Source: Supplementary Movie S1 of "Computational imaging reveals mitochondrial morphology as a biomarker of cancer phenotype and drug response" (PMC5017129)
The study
The authors build an image-analysis method that sorts mitochondria in single cells into punctate, intermediate or filamentous classes. They apply it to cancer cell lines, patient-derived ovarian cancer cells and fine needle aspirates from mouse tumours, with and without drugs.

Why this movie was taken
It is the live-imaging starting point for the study, most of whose measurements are on fixed cells. OVCA-429 human ovarian cancer cells express a GFP targeted to mitochondria, shown here in greyscale (bright = mitochondrial GFP). No drug treatment is mentioned for this movie. One field with several cells, single channel, no labels, clock or scale bar; pixel size is not given. The supplement states 1 frame per second for 20 min. The file has 1201 frames but only about 401 distinct images, so the real interval between distinct images may be about 3 s; this is unsure.

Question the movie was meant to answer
How do the shape, position and arrangement of mitochondria in living cells behave over a period of minutes?

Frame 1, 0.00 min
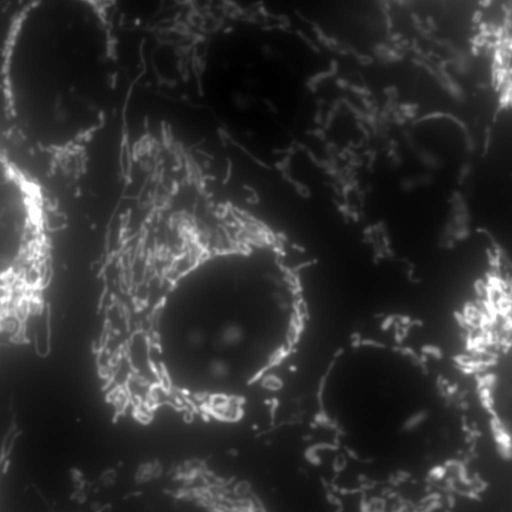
These ovarian cancer cells carry GFP in their mitochondria, which form a changeable network instead of fixed, separate beads. In mammalian cells generally, mitofusins and OPA1 join the outer and inner membranes, DRP1 cuts tubules, often where the ER wraps them, and kinesin and dynein pull them along microtubules through Miro-TRAK adaptors. The balance sets whether a cell looks filamentous or punctate and lets mitochondria share contents, isolate damaged parts and place ATP supply and calcium buffering. The movie asks how far that arrangement shifts over minutes without any stated drug.

At the start, the central cell is mostly filamentous. Its tubules crowd against the nucleus, which excludes mitochondria, and spread asymmetrically: a thin layer hugs one side, while the broad cytoplasm opposite holds long, roughly parallel tubules, probably aligned on microtubules. From its upper corner one very thin strand already runs far past the main network, probably drawn out by motors. Loops and rings cluster below the nucleus; these could be curled tubules or swollen mitochondria. The soft, round spots over the nucleus are probably weak nucleolar background, since they are smooth and rounded where the mitochondria are tubular, though out-of-focus mitochondria are possible.

Neighbours differ: the cell to the lower right has sparser, shorter pieces, so morphology already varies between cells. Brightness also varies, but that probably reflects GFP expression and focal depth, not mitochondrial activity. One still cannot show which touching tubules are truly fused.

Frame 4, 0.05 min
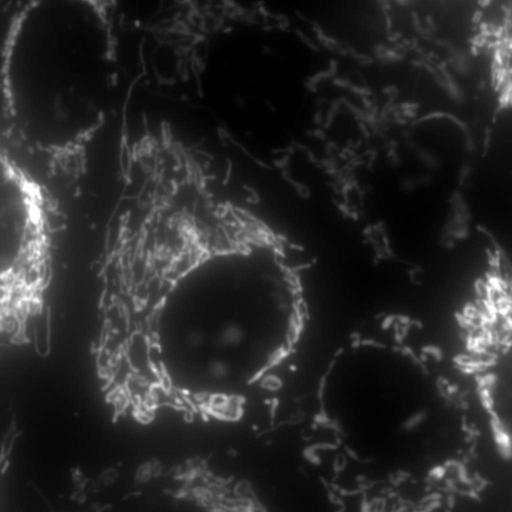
Over about three seconds the mitochondria keep their overall layout and shift only locally, so the network's large-scale organisation persists on this timescale. The central cell retains its perinuclear layer, parallel tubules and cluster of rings, and the left-hand neighbour's long hairpin tubule also stays bent. Microtubule attachment and crowding by other organelles probably hold these shapes.

Free ends are more mobile. In the dim cell at the upper right, a fine strand trailing from its mitochondria carries a hooked tip out into the sparse cytoplasm; the strand straightens while the tip goes from an open hook to a tighter curl. On the bright right-hand neighbour, a projecting tubule loses much of its curve. Motor pulling, cytoplasmic jostling and thermal bending could all contribute, though a slight move through focus could mimic the curl. I see no convincing fission or fusion, and a few seconds without one says little about their rates.

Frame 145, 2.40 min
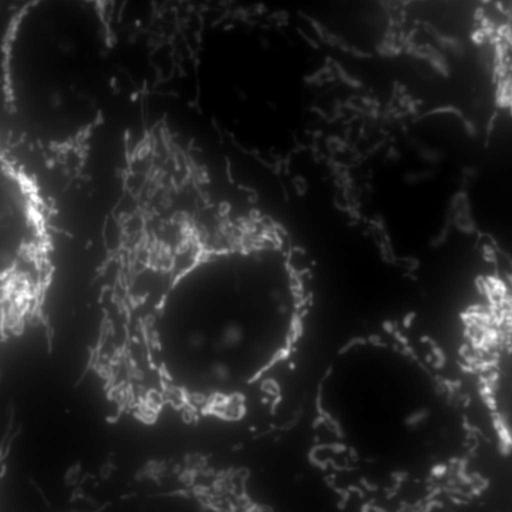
Long thin mitochondrial tubules break within seconds and their ends draw back, while the network around them rearranges inside cells that barely move. The left-hand neighbour's hairpin splays by about 0.8 min, thins at its bend, and parts there at 1.35 min; both limbs stay visible, the inner one shortening toward its cell. In the central cell, the long strand beyond the upper corner becomes beaded at about 1.5 min and separates by 1.65 min; the stump withdraws, and the outer piece shortens into a bright bead by 2.4 min, still held at a branch point. Pinching before parting makes both strong fission candidates, and the recoil suggests the tubules were under tension. In other cells, thin tubules pulled from mitochondria break in this way with DRP1 and ER wrapping involved (PMC10998583); neither is labelled here.

Beside the central nucleus, mitochondria part and open a gap, leaving the perinuclear layer in pieces; transport or displacement by another organelle could explain this. Above the nucleus, straight tubules give way to rings and rounded profiles, suggesting curling or local swelling. The nucleus and the ring cluster stay put and filamentous regions remain, so this is local remodelling, not wholesale fragmentation.

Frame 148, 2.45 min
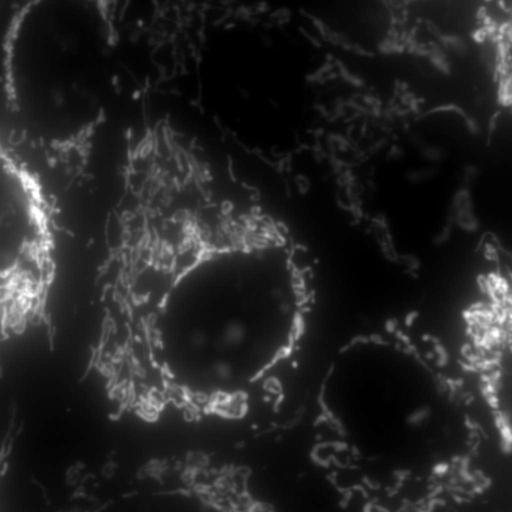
The mitochondria largely hold their arrangement over these three seconds, so the rearrangement seen over the previous two minutes is the sum of many small movements and not one abrupt collapse. All the cells shift together by a similar small amount, nucleolar spots included, which points to the stage rather than to migration or transport.

Allowing for that shift, the central cell keeps the gap beside its nucleus, the separated pieces of its perinuclear layer and its ring cluster. The gap is therefore a lasting local state, probably maintained by another organelle filling the space or by mitochondria anchored on either side, though neither is labelled.

Thin, loosely held tubules remain the most mobile: above the bright right-hand cell, one strand bends into a clearer arch, consistent with motor pulling or passive bending. Slightly crisper focus may explain why some rings and hooks elsewhere look more distinct. I see no convincing fission or fusion.

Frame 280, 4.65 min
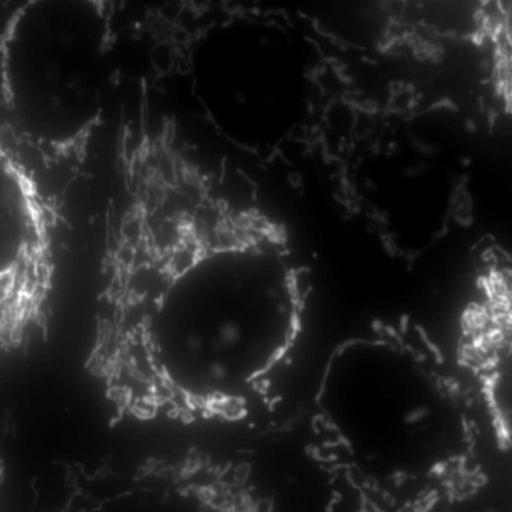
Mitochondria keep reshaping in both directions, with some straightening and joining up while others bead or separate, so the network turns over without a cell-wide shift toward fragmentation. Above the central cell, the bright bead left by the broken strand moves onto the tip of a neighbouring fine strand by 3.0 min, then lengthens and fades while that strand brightens by about half. This fits matrix GFP spreading from the bead along a connected tubule, although the two fine limbs also draw closer together. A further thin tubule rises along the upper edge by 4.65 min, probably by motors on microtubules.

In the lower-right cell, separate pieces along the nucleus become one apparently continuous tubule by about 4.3 min, and a curled neighbour opens into a rod. Mitofusin-mediated fusion could explain the first, but end-to-end contact or movement into focus would look the same.

In the central cell, the lower-left projection folds back into loops by 3.6 min. The right perinuclear layer pulls away from the upper network between 3.2 and 3.6 min, leaving a barely visible thread. A tubule beside the nucleus becomes beaded late, possibly through constrictions before division, and the ring-and-tail below the nucleus resolves into smaller pieces, a fission candidate. The dark patch beside the nucleus persists with a rounded outline, favouring an unlabelled organelle or vacuole that excludes mitochondria.

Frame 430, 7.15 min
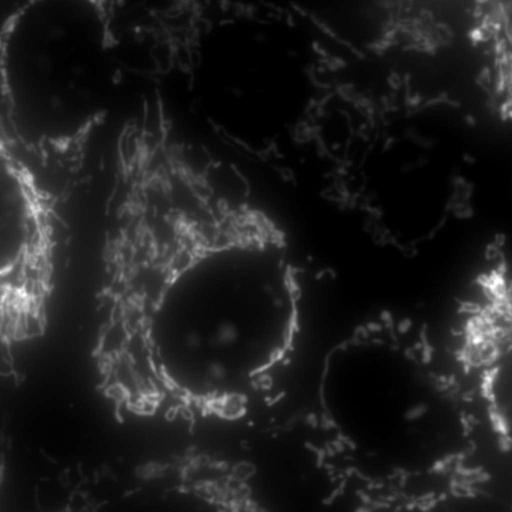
Mitochondria in the lower-right cell shift toward shorter, rounder pieces while the central cell stays mostly filamentous, so the balance is being set locally. The tubule that looked joined along the lower-right nucleus thickens and breaks into beads at its upper end from about 5.5 min, yet its side stretch stays continuous and thin. Near its upper end, a rod folds into a hook by 5.1 min and appears as two pieces by 5.9 min. Both changes fit DRP1-type constriction and fission, though tilting or curling out of focus could mimic them.

The central cell gives another clear fission candidate: a side branch of its right perinuclear layer is connected at 5.1 min and separate at 5.2 min, then moves outward and bends into an arch by 7.15 min. Its slow drift could reflect motor transport or cytoplasmic motion.

At the central cell's upper margin, growth and withdrawal run side by side. The strand that took up the bead shortens from about 5.3 min, while one beside it grows out from about 6 min and passes its tip by 6.5 min. Neighbouring tubules are therefore pulled or released independently, probably on different microtubules. The left-hand neighbour also sends out a thin tubule from its lower edge.

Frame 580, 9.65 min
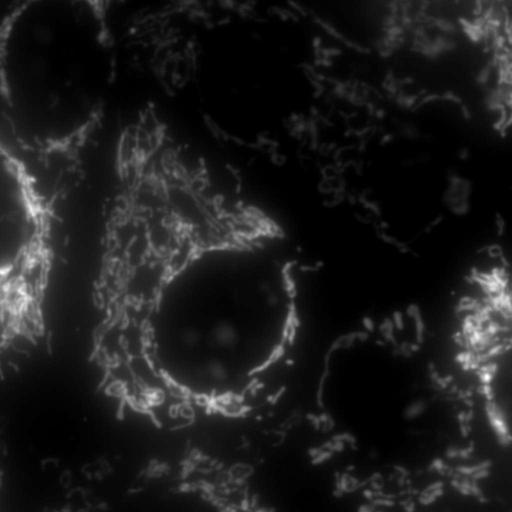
Mitochondria are now retracting from the cell margins as well as extending, so reach into the periphery looks like a reversible balance. The central cell's new strand reaches its full length beyond the upper edge by about 7.5 min, holds it until about 9.0 min, then shortens to a stub by 9.65 min. Kinesin and dynein pulling in opposite directions, or recoil after a motor lets go, could explain this.

The left-hand neighbour's lower tubule follows a different course: it lengthens, loops back on itself by about 8.9 min, opens at 9.1 min, becomes beaded and is in separate pieces by 9.5 min. The pieces stay in view, so the tubule probably divided instead of simply retracting or leaving focus.

The severed branch beside the central nucleus uncurls from an arch into a nearly straight rod by 8.6 min and ends near the perinuclear layer without visibly rejoining it, so its outward drift was not one-way.

In the lower-right cell, the long tubule's upper end meets an oval mitochondrion around 8.8–9.2 min, but continuity is uncertain. Its lowest stretch, which ran on past a small looped mitochondrion to the cluster below, thins from about 8.3 min and is gone by 8.9 min, a fission or detachment candidate. Nearby, a rod bends into a loop, then an arch, so short pieces there are still remodelling.

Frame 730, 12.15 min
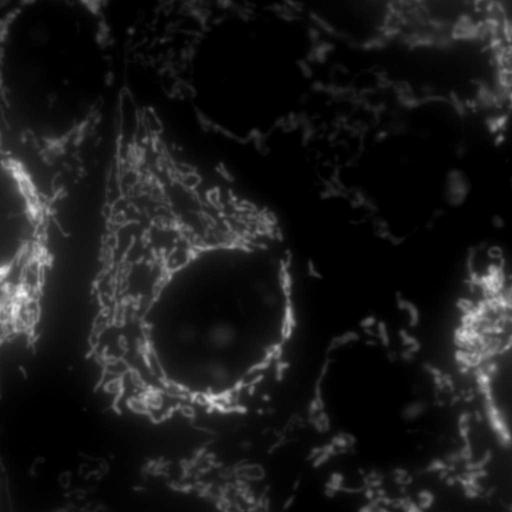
Mitochondria in the central cell push back past its upper margin, supporting a reversible balance of extension and retraction. A single fine strand appears along that edge at about 10.0 min, lengthens steadily and brightens by 11.3 min. From 11.6 min a side limb runs down from its bend and meets the main network by 11.75 min, so by 12.15 min the strand forms a branched, inverted V whose stem still runs on outward. This order fits a tubule drawn out first and branched or joined afterwards. In other mammalian cells KIF5B pulls out such thin tubules along microtubules (PMC7478960), but the motor is not seen here. The opposite corner loses its tapered bundle, leaving shorter pieces and loops, so extension is local.

The perinuclear layer also links up: a thin tubule reaches from the upper-left arc toward the lower one by about 10.9 min, and around the lower right of the nucleus the layer breaks into wavy segments, then seems to close its gap with the bottom cluster; overlap or fusion could explain either. The branch severed at 5.2 min, still free beside the nucleus, turns and folds into a V, probably because it is weakly anchored.

In the lower-right cell, the long tubule's lower end is again joined to, or lying on, the small looped mitochondrion beside it. The left-hand neighbour also extends fine tubules outward.

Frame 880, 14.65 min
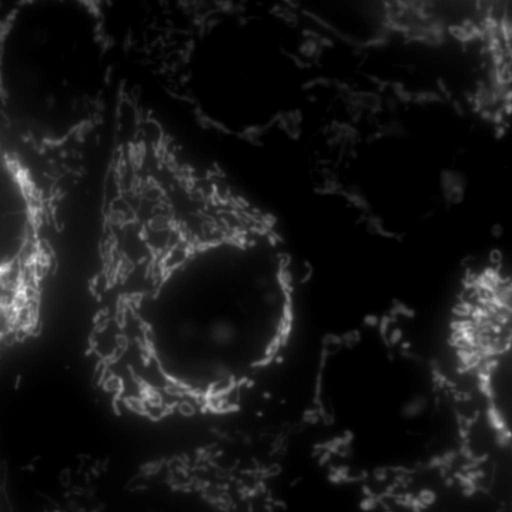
The mitochondrial layer around the central cell's nucleus separates into arcs while the nucleus stays in place, so its continuity depends on brief links between mitochondria. On the side facing the broad cytoplasm, a bridging strand thins by about 13 min and a gap follows by 13.4–13.8 min. Thinning before parting fits stretching, followed by fission or simple sliding apart. At the lower right, the bridge to the bottom cluster also parts, leaving a wide gap by 14.65 min. The closure suggested at 12.15 min was therefore temporary, probably contact or short-lived fusion. The arcs themselves remain elongated, which argues against general fragmentation.

At the upper margin the branched strand stays extended, its stem reaching far outward, until 14.35 min; three seconds later the stem is interrupted, leaving a stub on the cell side that keeps shortening and a separate piece farther out. So abrupt a break with recoil suggests a tubule under tension, and fission is likely, although the lost stretch could have dipped out of focus.

The isolated V-shaped rod curls, straightens by 14.23 min and bends again with little net travel, supporting weak anchoring and passive flexing or intermittent motor pulling. In the lower-right cell, the long tubule straightens, possibly under tension, while nearby short pieces regroup.

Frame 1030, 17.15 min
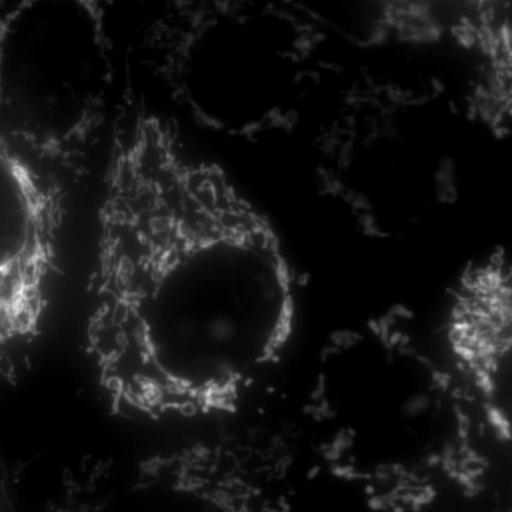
The mitochondria make new contacts around the central cell's nucleus and at its upper margin while a long tubule comes apart in the lower-right cell, so each region follows its own course. The right perinuclear arc closes on the upper network by about 16.3 min and stays apposed, though its lower gap remains open. Beside the nucleus, a bracket-shaped group gathers into a star-like cluster that narrows the gap between upper and lower mitochondria. Fusion is possible, but contact or overlap would look the same.

At the upper margin, the stub left by the break shrinks by 15.0 min, grows out again from about 15.5 min and meets the detached outer piece end to end at 16.05 min. The two then remain one continuous strand with a bright tip, which makes this a good fusion candidate. Fission followed by fusion of the products is also common in other cells (PMC3359327).

The straightened tubule in the lower-right cell becomes pinched at one point by about 14.8 min and parts there at 15.45 min. Both ends stay sharp and draw apart, the upper one ending as a short hook. Fission, perhaps under tension, fits better than loss of focus.

The isolated rod beside the central nucleus becomes compact, while another below the left-hand neighbour turns with little initial travel, consistent with weak anchoring.

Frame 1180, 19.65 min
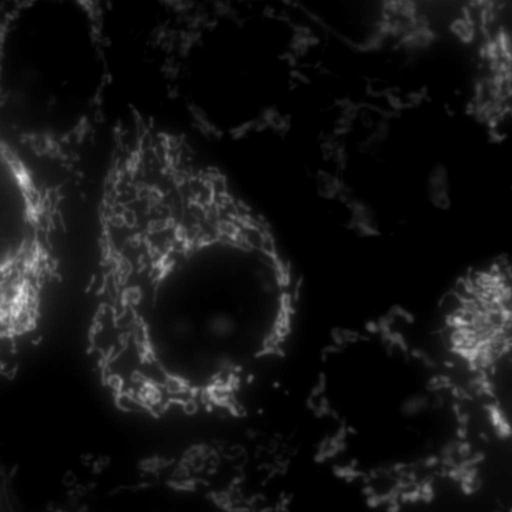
The mitochondria in the central cell keep remodelling without becoming generally fragmented: over nearly 20 minutes, reshaping is continuous but the broad perinuclear arrangement survives. The star-like cluster beside its nucleus draws in its arms from about 18 min and becomes a compact ring that lasts to 19.65 min. Curling of flexible tubules, perhaps with fusion, could produce this, so the contacts noted at 17.15 min were not a stable bridge. At the lower-left corner, a hook's straight limb progressively folds in, leaving a small ring.

The rejoined strand beyond the upper margin holds until about 17.8 min, then draws in over roughly a minute, leaving only a short tapered tip by 18.8 min. This steady shortening without a visible break differs from the sudden parting at 14.4 min and fits dynein pulling or release of an outward pull. On the right of the nucleus, a waist in the perinuclear arc narrows to a fine thread by about 18.4 min and has parted by about 19.2 min, a fission or sliding-apart candidate. The compact rod beside it lengthens again, so its compaction was reversible folding or tilting. The lower-right cell retains mainly short, regrouping pieces, so the difference between cells persists.

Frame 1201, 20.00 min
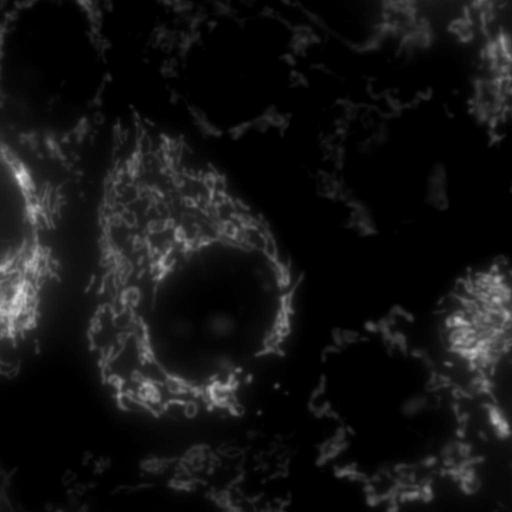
The mitochondria end the movie still flexing within a stable cellular layout, and 21 seconds is enough to reposition individual tubules but not to change either cell's overall character. The compact ring beside the central nucleus becomes rounder from a boxier outline without opening out, so it is a persistent but pliable structure.

On the opposite side of the nucleus, the isolated rod tilts until its inner end meets the lower perinuclear piece, forming a Y beside the break noted at 19.2 min. This could be an early step toward fusion, but a single channel cannot separate contact or overlap from membrane joining. The break itself remains, so it was more than a momentary gap.

Below the left-hand neighbour, a small V-shaped mitochondrion swings into an upright rod within about seven seconds and travels little, which favours pivoting or folding of a weakly anchored piece over sustained transport. The neighbour's fringe tubules also straighten into a more parallel set, perhaps along shared microtubules.

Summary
Mitochondria in these ovarian cancer cells form a perinuclear-weighted network that is rebuilt locally while its broad layout persists. In mammalian cells generally, mitofusins and OPA1 fuse tubules, DRP1 divides them, and motors move them along microtubules; none of these is labelled here. Most three-second steps brought only small bends, but breaks also happened that fast. The left-hand neighbour's hairpin parted at its bend at 1.35 min, the central cell's long upper strand beaded and parted by 1.65 min, and a perinuclear side branch separated between 5.1 and 5.2 min. The left-hand neighbour's looped tubule broke into pieces from 9.1 to 9.5 min. Fine strands reached beyond the central cell's upper margin from the start, and by 18.8 min they had repeatedly extended and withdrawn; one broke at 14.4 min and met its outer piece end to end at 16.05 min. The layer around the central nucleus parted at its upper right by 3.6 min and closed there by about 16.3 min, while its lower-right gap closed for a time near 12 min and was wide by 14.65 min. In the lower-right cell, a long tubule beside the nucleus straightened by 14.65 min and parted at 15.45 min. A star-like cluster became a ring by 19.65 min. Nuclei moved little beyond a slow drift shared by the field, so these changes arose within the cytoplasm.

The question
Mitochondria change shape within seconds and their local arrangement within minutes, while their overall position stays comparatively stable. The central cell keeps its nucleus-hugging layer and asymmetric cytoplasmic mass at 0.00, 9.65 and 20.00 min, yet individual tubules bend, curl, part and meet. Its upper tubules end more looped and less parallel than they began, without wholesale fragmentation; the lower-right cell retains shorter, sparser pieces. The movie answers clearly that arrangement is dynamic, but only partly how. Partings with pinching first and both ends still in view are strong fission candidates, and the join at 16.05 min is a good fusion candidate. In crowded regions one focal plane and one marker cannot separate fusion from contact, or fission from sliding or loss of focus, and without a count of events, rates and class changes remain unknown.

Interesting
Rings recur, and one formed from the star-like cluster beside the central nucleus. They could be curled tubules, closed fused loops or swollen mitochondria; imaging stress is possible, since the mean signal roughly halves after the first image, probably through bleaching. Confidence is high that ring-like profiles occur, low about their cause. Three-dimensional super-resolution, matrix photoactivation and varied light doses would test this.

Thin, drawn-out tubules are where the clearest breaks occur: the hairpin, the upper strand twice, and the lower-right cell's tubule after it straightened, with ends drawing back. In other cells tensile force drives this kind of fission, with DRP1 and ER wrapping involved (PMC10998583), and mechanical stimulation recruits the fission machinery (PMC5679753). Confidence is moderate that these tubules divided, low to moderate that tension was the trigger. Imaging DRP1, ER and microtubules together, then pulling on or releasing tubules, could test it.

After the first strand broke, its outer piece condensed into a bead that faded between about 3.0 and 4.65 min as the adjoining strand brightened, as if matrix GFP drained along a connected tubule. Limbs drawing together could also raise the strand's brightness, so confidence is low to moderate; photoactivating one bead would show whether the matrix is shared.

Neighbouring cells keep different morphologies under the same conditions. This could reflect cell-cycle stage, metabolism or the height of the optical section. Confidence is moderate that the difference persists, low about its cause. Whole-cell volumes with cell-cycle and membrane-potential reporters would separate these, and would show whether one live snapshot classifies a cell reliably.

